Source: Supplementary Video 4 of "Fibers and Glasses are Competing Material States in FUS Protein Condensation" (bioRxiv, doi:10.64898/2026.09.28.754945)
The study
The authors reconstitute droplet-like condensates of purified wild-type FUS tagged with mGFP in vitro (no cells), add fragmented preformed FUS fibers as "seeds" to start fiber formation, and use confocal fluorescence microscopy to study how fibers and condensates relate.

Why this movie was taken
It is a photobleaching experiment on a fiber in contact with a condensate that is co-localized with a seed. A high-intensity laser bleaches a small area on the fiber, intended as a position mark along it. The same field is shown in three stacked panels: top, FUS-mGFP (green); middle, proteostat (white), a dye that fluoresces when intercalated into cross-beta-sheet structures and so reports fibers; bottom, the two merged. The first frame is labelled "pre-bleach" and the last "120 min"; the text gives 20-minute imaging intervals after bleaching. Many frames of the file are repeats. Scale bar 5 µm.

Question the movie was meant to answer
After bleaching, where is the marked area relative to the condensate and to the free end of the fiber over time, and does the fiber itself change?

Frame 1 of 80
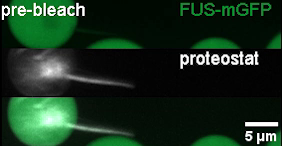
Purified FUS-mGFP has phase-separated into droplets, dense protein pools held together by many weak, transient contacts and surrounded by a dilute phase. In the droplet with the fiber, about 10 µm across, proteostat is brightest in an off-centre focus, presumably the seed, from which cross-beta-rich material fans out. One bright fiber leaves this region, crosses the droplet surface and ends freely about 9 µm outside; a second, far fainter fiber starts beside it, so the seed has probably started several. The neighbouring droplets are rich in FUS-mGFP but show no detectable proteostat, so cross-beta structure is not a general property of these condensates here.

The main fiber is bright with proteostat yet faint in FUS-mGFP, probably because it is thin and holds far less protein per imaged volume than the droplet. FUS-mGFP is slightly dimmer at the seed, perhaps because the seed takes up space or carries less label.

Amyloid-like fibers generally grow by adding monomers at their ends. A bleached mark can show which end does so here. Growth at the condensate would carry the mark outward, with its distance to the free tip constant; growth at the tip would leave the mark in place while the tip advances. Refilling of the mark would instead suggest dye exchange, subunit exchange or new FUS binding along the fiber. Nothing is bleached yet, and one frame cannot show whether the fiber is growing.

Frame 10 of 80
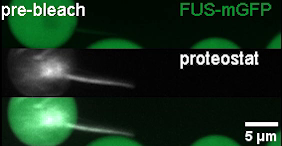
The fiber, its seed-bearing condensate and the neighbouring droplets are unchanged, and the label still reads "pre-bleach", so this is almost certainly the same time point shown again. The unchanged fiber length and tip position therefore say nothing about whether the fiber is growing or stalled, and no bleached mark has been made yet.

What this state does provide is the reference for later frames: proteostat runs without a gap from the seed region to the free tip, getting weaker toward the tip, so any dark stretch that appears later can be put down to the laser. The weaker signal near the tip probably means that the fiber is a bundle with fewer filaments there, although a tip tilting out of the focal plane would look the same. FUS-mGFP on the fiber is already close to background beyond its first few micrometres, so the mark will probably be easier to follow with proteostat.

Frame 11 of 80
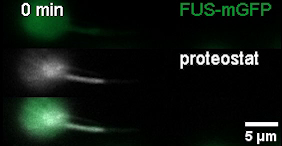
The laser has now marked the fiber: proteostat stays strong to about 8 µm from the seed, then drops sharply to about a tenth of that level and continues as a faint thread for about 5 µm. Before bleaching, proteostat declined only gradually along this stretch, so this is most likely bleached dye rather than a cut or disassembly, since the thread still reaches about as far as the old tip. The sharp inner edge is the usable position mark; the outer edge is hard to see, so the bleached stretch may include the tip.

The condensate has probably not shrunk. Its blurred outline, together with the near-disappearance of the unbleached neighbours, points to a shifted focal plane, so the lower FUS-mGFP signal cannot be read as protein loss. In this plane, FUS-mGFP can be followed faintly toward the tip, so its earlier near-absence there was at least partly a focus effect. The second, fainter fiber from the seed side, barely visible before, is clearer here, probably for the same reason rather than because it has just grown. Neither growth nor recovery can be judged yet.

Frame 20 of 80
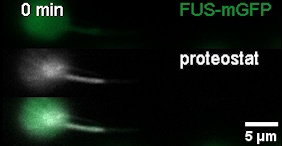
The fiber, its bleached stretch and the condensate are unchanged, and the label still reads 0 min, so this is almost certainly the same time point repeated. The lack of proteostat recovery therefore does not show that dye or FUS subunits fail to exchange along the fiber, and the steady tip does not show that growth has stopped.

The frame does fix the starting distances. The sharp inner edge of the mark lies about 5 µm outside the condensate, whether judged from its blurred outline here or its sharp pre-bleach one, and about 8 µm from the seed; the faint thread runs about 5 µm farther to its visible end. If the fiber adds FUS at the condensate, the first distances should lengthen while the last holds; if it adds FUS at the free tip, the reverse. FUS-mGFP on the fiber also drops to about half at the mark's inner edge, where it was nearly level before bleaching, so the laser probably bleached mGFP as well as dye. Proteostat still gives the higher-contrast mark.

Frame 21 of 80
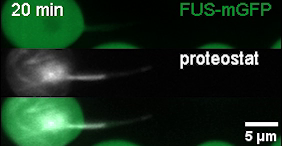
The fiber is probably lengthening at its free end. The mark's inner edge still lies about 8 µm from the seed, while the fiber beyond it has gone from about 5 to 7 µm. Its tip is now about 15.5 µm from the seed, against 13 before bleaching, so growth is probably about 2–2.5 µm, unless a tilted tip was partly hidden before. The last 1–2 µm is brighter with proteostat than the stretch behind it and starts at or just beyond the old tip, as expected for newly added cross-beta structure, though an unbleached old tip would look the same.

The mark remains dim, so proteostat has not visibly refilled it. The fiber has swung and now curves, showing that it bends without losing its anchorage.

The seeded condensate, back in focus, has gained FUS-rich material. Its outline has widened from about 10 to 12 µm and come to a point where the fiber exits, while its proteostat-rich part spans about the same width as before. A focal shift alone should have changed both, so a proteostat-poor FUS liquid has probably joined it, perhaps by fusion with an unseeded droplet, and wets the fiber. Its edge has advanced along the fiber, cutting the mark-to-condensate distance from about 5 to 3 µm, so the seed is the safer reference.

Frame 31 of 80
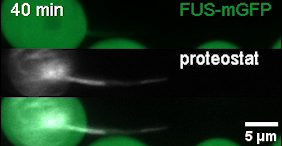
The fiber is growing at its free end, now more clearly than at 20 min. The mark's inner edge is still about 8 µm from the seed and the dim stretch is still about 5.5 µm long, while the brighter proteostat segment beyond it has lengthened from about 1.7 to 4 µm. An unbleached old tip would not lengthen like this, so most of that segment is probably cross-beta structure added after bleaching, at about 0.12 µm per minute.

Growth at the condensate would have pushed the mark outward, and this is not seen. The mark is still sharply bounded, but its proteostat has risen from about a sixth to a quarter of the unbleached base. Dye exchange or new FUS binding along the shaft could do this, and improved focus could contribute.

The tip is now about 12 µm outside the condensate, so FUS probably reaches it through the dilute phase, which condensates could replenish, although transport along the fiber is possible. The fiber has swung toward a neighbouring droplet while staying anchored. Its FUS-mGFP is fainter, but a focus change could explain this.

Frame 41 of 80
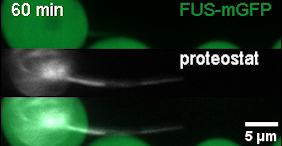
The fiber keeps elongating at its free end, at a nearly unchanged rate. The proteostat-positive segment beyond the mark has lengthened from about 4 to 6.5 µm, while the mark's inner edge remains about 8 µm from the seed and the dim stretch stays between 5 and 6 µm long. This again fits tip addition, not lengthening at the condensate or within the shaft.

The rate is about 0.12 µm per minute, or roughly four cross-beta layers per second per filament at the 0.47–0.48 nm strand spacing of amyloid-like FUS fibrils [PMC7665218]. It holds although the tip is now over 14 µm outside the condensate, which weakens the idea that transport along the fiber limits growth. More probably, the surrounding droplets buffer dilute-phase FUS at a near-constant concentration, but this is not measured here.

Proteostat has also risen again, both in the mark, now about 30% of the base, and in the part of the new segment laid down earlier. That part was made after the bleach, so the fiber may be gaining filaments along its length, not just swapping bleached dye.

The bleached stretch runs close to the neighbouring droplet, yet no proteostat appears inside that droplet, so proximity to the fiber's side has not visibly seeded it.

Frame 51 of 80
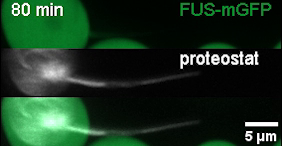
The fiber is still adding material at its free end, with no sign of slowing. Its tip advanced about 2.4 µm, again about 0.12 µm per minute, and is now roughly 17 µm outside the condensate. The proteostat-positive segment beyond the mark has grown to about 9 µm, while the mark's inner edge stays about 8 µm from the seed. A very faint FUS-mGFP line can now be followed into the new segment, consistent with labelled FUS having built it. Steady growth suggests that neither usable FUS nor active filament ends have run short.

The mark's inner edge is still sharp, but the bleached stretch has brightened further, to about a third of the base, while the base is unchanged. The older part of the new segment has brightened too. Filaments added along the shaft could explain both; dye exchange could explain only the mark easily.

The seeded condensate is marginally wider. Less of one neighbouring droplet is visible, but its visible edge keeps the same curvature, so it has probably moved rather than lost protein. One curved proteostat strand inside the seeded condensate is more distinct and the proteostat-rich part around it brighter, which suggests continued assembly there, though focus may contribute.

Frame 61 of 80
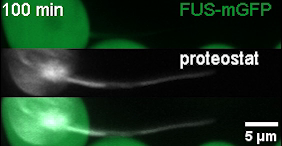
The fiber is still elongating at its free end at the same pace. The tip advanced about 2.5 µm to roughly 19 µm outside the condensate, and the proteostat-positive segment beyond the mark is now between 11 and 12 µm long. The mark's inner edge remains about 8 µm from the seed, so 80 minutes of growth since the 20-minute image has added about 10 µm beyond the mark and no detectable length behind it.

The new segment is still weaker in proteostat than the unbleached base, but its oldest part has brightened by about half since 40 min. The mark has brightened in step, to nearly 40% of the base, while the base has changed little. Equal gains in bleached and never-bleached stretches point to filaments being added along a bundle that a few leading filaments extended first, although slow dye binding could look the same. Any widening is below what these images resolve.

The seeded condensate did not widen further, which weakens the idea of ongoing protein transfer between droplets. Its proteostat-rich part now has a sharp curved edge inside a wider FUS-rich, proteostat-poor rim. Its internal strands shifted slightly, without clear lengthening.

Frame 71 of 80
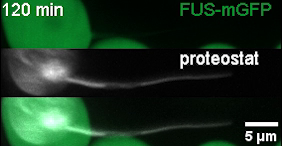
The fiber ends the movie still elongating at its free tip, with no slowing. The tip advanced about 2.4 µm to roughly 21 µm outside the condensate, while the mark's inner edge is still about 8 µm from the seed. Since 20 min the fiber has added about 12 µm beyond the mark at a near-constant 0.12 µm per minute, with no detectable length added behind it. Sliding out of the condensate, or insertion at its surface, would have carried the mark outward.

Such linear growth suggests a steady level of free FUS, probably buffered by the condensates, and steady addition at the leading filament ends. It does not show that the number of active ends is fixed, since filaments in a bundle could stop while others carry the tip forward. The faint FUS-mGFP line still follows the fiber beyond the mark, consistent with labelled FUS in the new segment.

The bleached stretch now reaches about 40% of the base, and the oldest new material about half, so both have gained proteostat without catching up. The condensate keeps anchoring the fiber. Its internal strands show no clear lengthening, but proteostat in the part away from the fiber is about 30% higher than at 20 min, so cross-beta structure is probably still accumulating there too.

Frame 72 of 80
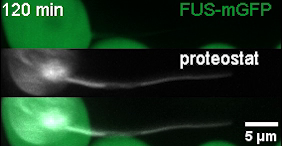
The fiber, its bleached mark and the condensate are unchanged, and the label still reads 120 min, so this is almost certainly the same time point repeated. The steady tip, about 21 µm outside the condensate, therefore does not mean that growth has stopped, and the still-dim mark adds no new evidence about exchange. The strands within the seeded condensate are also the same, so nothing new can be said about assembly there.

The main result stands: the length gained after bleaching lies beyond the mark, at the free end, while the mark has kept its distance from the seed.

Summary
Purified FUS-mGFP forms protein-dense droplets. In one of them, a seed region strong in proteostat anchors a fiber that extends into the dilute phase, with its tip about 9 µm outside the droplet (13 µm from the seed) before bleaching. At 0 min the laser dimmed proteostat from about 8 µm beyond the seed, probably through the existing tip. From 20 to 120 min the fiber added about 12 µm of proteostat-positive, hence cross-beta-rich, length at its free end, at a near-constant 0.12 µm per minute. Its tip finished about 21 µm outside the droplet. The mark stayed put and stayed dimmer than the base, but slowly regained proteostat, while the fiber swung and bent without losing its anchorage.

In other amyloids, monomers are thought to add directly to fiber ends [PMC10323017]. Here free FUS probably reaches the tip through the dilute phase, with condensates replenishing it, as proposed for fibrils of the hnRNPA1 low-complexity domain [PMC10533390], but the movie does not track FUS supply. The 0 min image is out of focus, so lengths are safest from 20 min on.

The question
The movie answers this clearly for this one fiber. The mark's inner edge stays about 8 µm from the seed (frames 20, 31, 61, 72), while its distance to the free end grows from about 7 µm at 20 min to 19 µm at 120 min. Its distance to the condensate surface does not increase; it falls from about 5 µm at bleaching to 3 µm at 20 min and 2 µm at 120 min, because the condensate's edge advances along the fiber. The fiber therefore lengthens at the free end, without visible insertion at the condensate. The mark's outer edge lies near the pre-bleach tip (frames 1, 31), so the segment beyond it is probably all new. Growth of ends buried in the seed remains unresolved.

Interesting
1. The seeded condensate widens from about 10 to 12 µm by 20 min and about 13 µm by the end, and loses its round outline, while its proteostat-rich part keeps roughly its original width. A FUS-rich, proteostat-poor rim is left, pointed at 20 min where the fiber exits. Fusion with an unseeded droplet is the likeliest cause: another movie of this study shows condensates with a sharp-edged fibrous part inside a larger FUS-rich outline after droplets merge. The change is fairly certain; the fusion itself was not caught, so z-stacks at shorter intervals would help.

2. The mark and the oldest part of the new segment brighten together. The mark goes from about 16% of the unbleached base at 20 min to 40% at 120 min, and the new segment reaches about half, while the base hardly changes. A few filaments may lead and others join along the shaft; dye exchange alone would not easily brighten never-bleached material. Moderately sure, since dye binding and focus also matter; electron microscopy of the same fiber would count filaments, and bleaching only the dye or only mGFP would separate exchange from addition.

3. The fiber runs close to a neighbouring droplet, yet no proteostat appears inside it. Fiber sides may seed poorly, or the two may not touch. Low confidence; bringing fiber sides and ends into contact with fresh droplets using optical tweezers would test this.

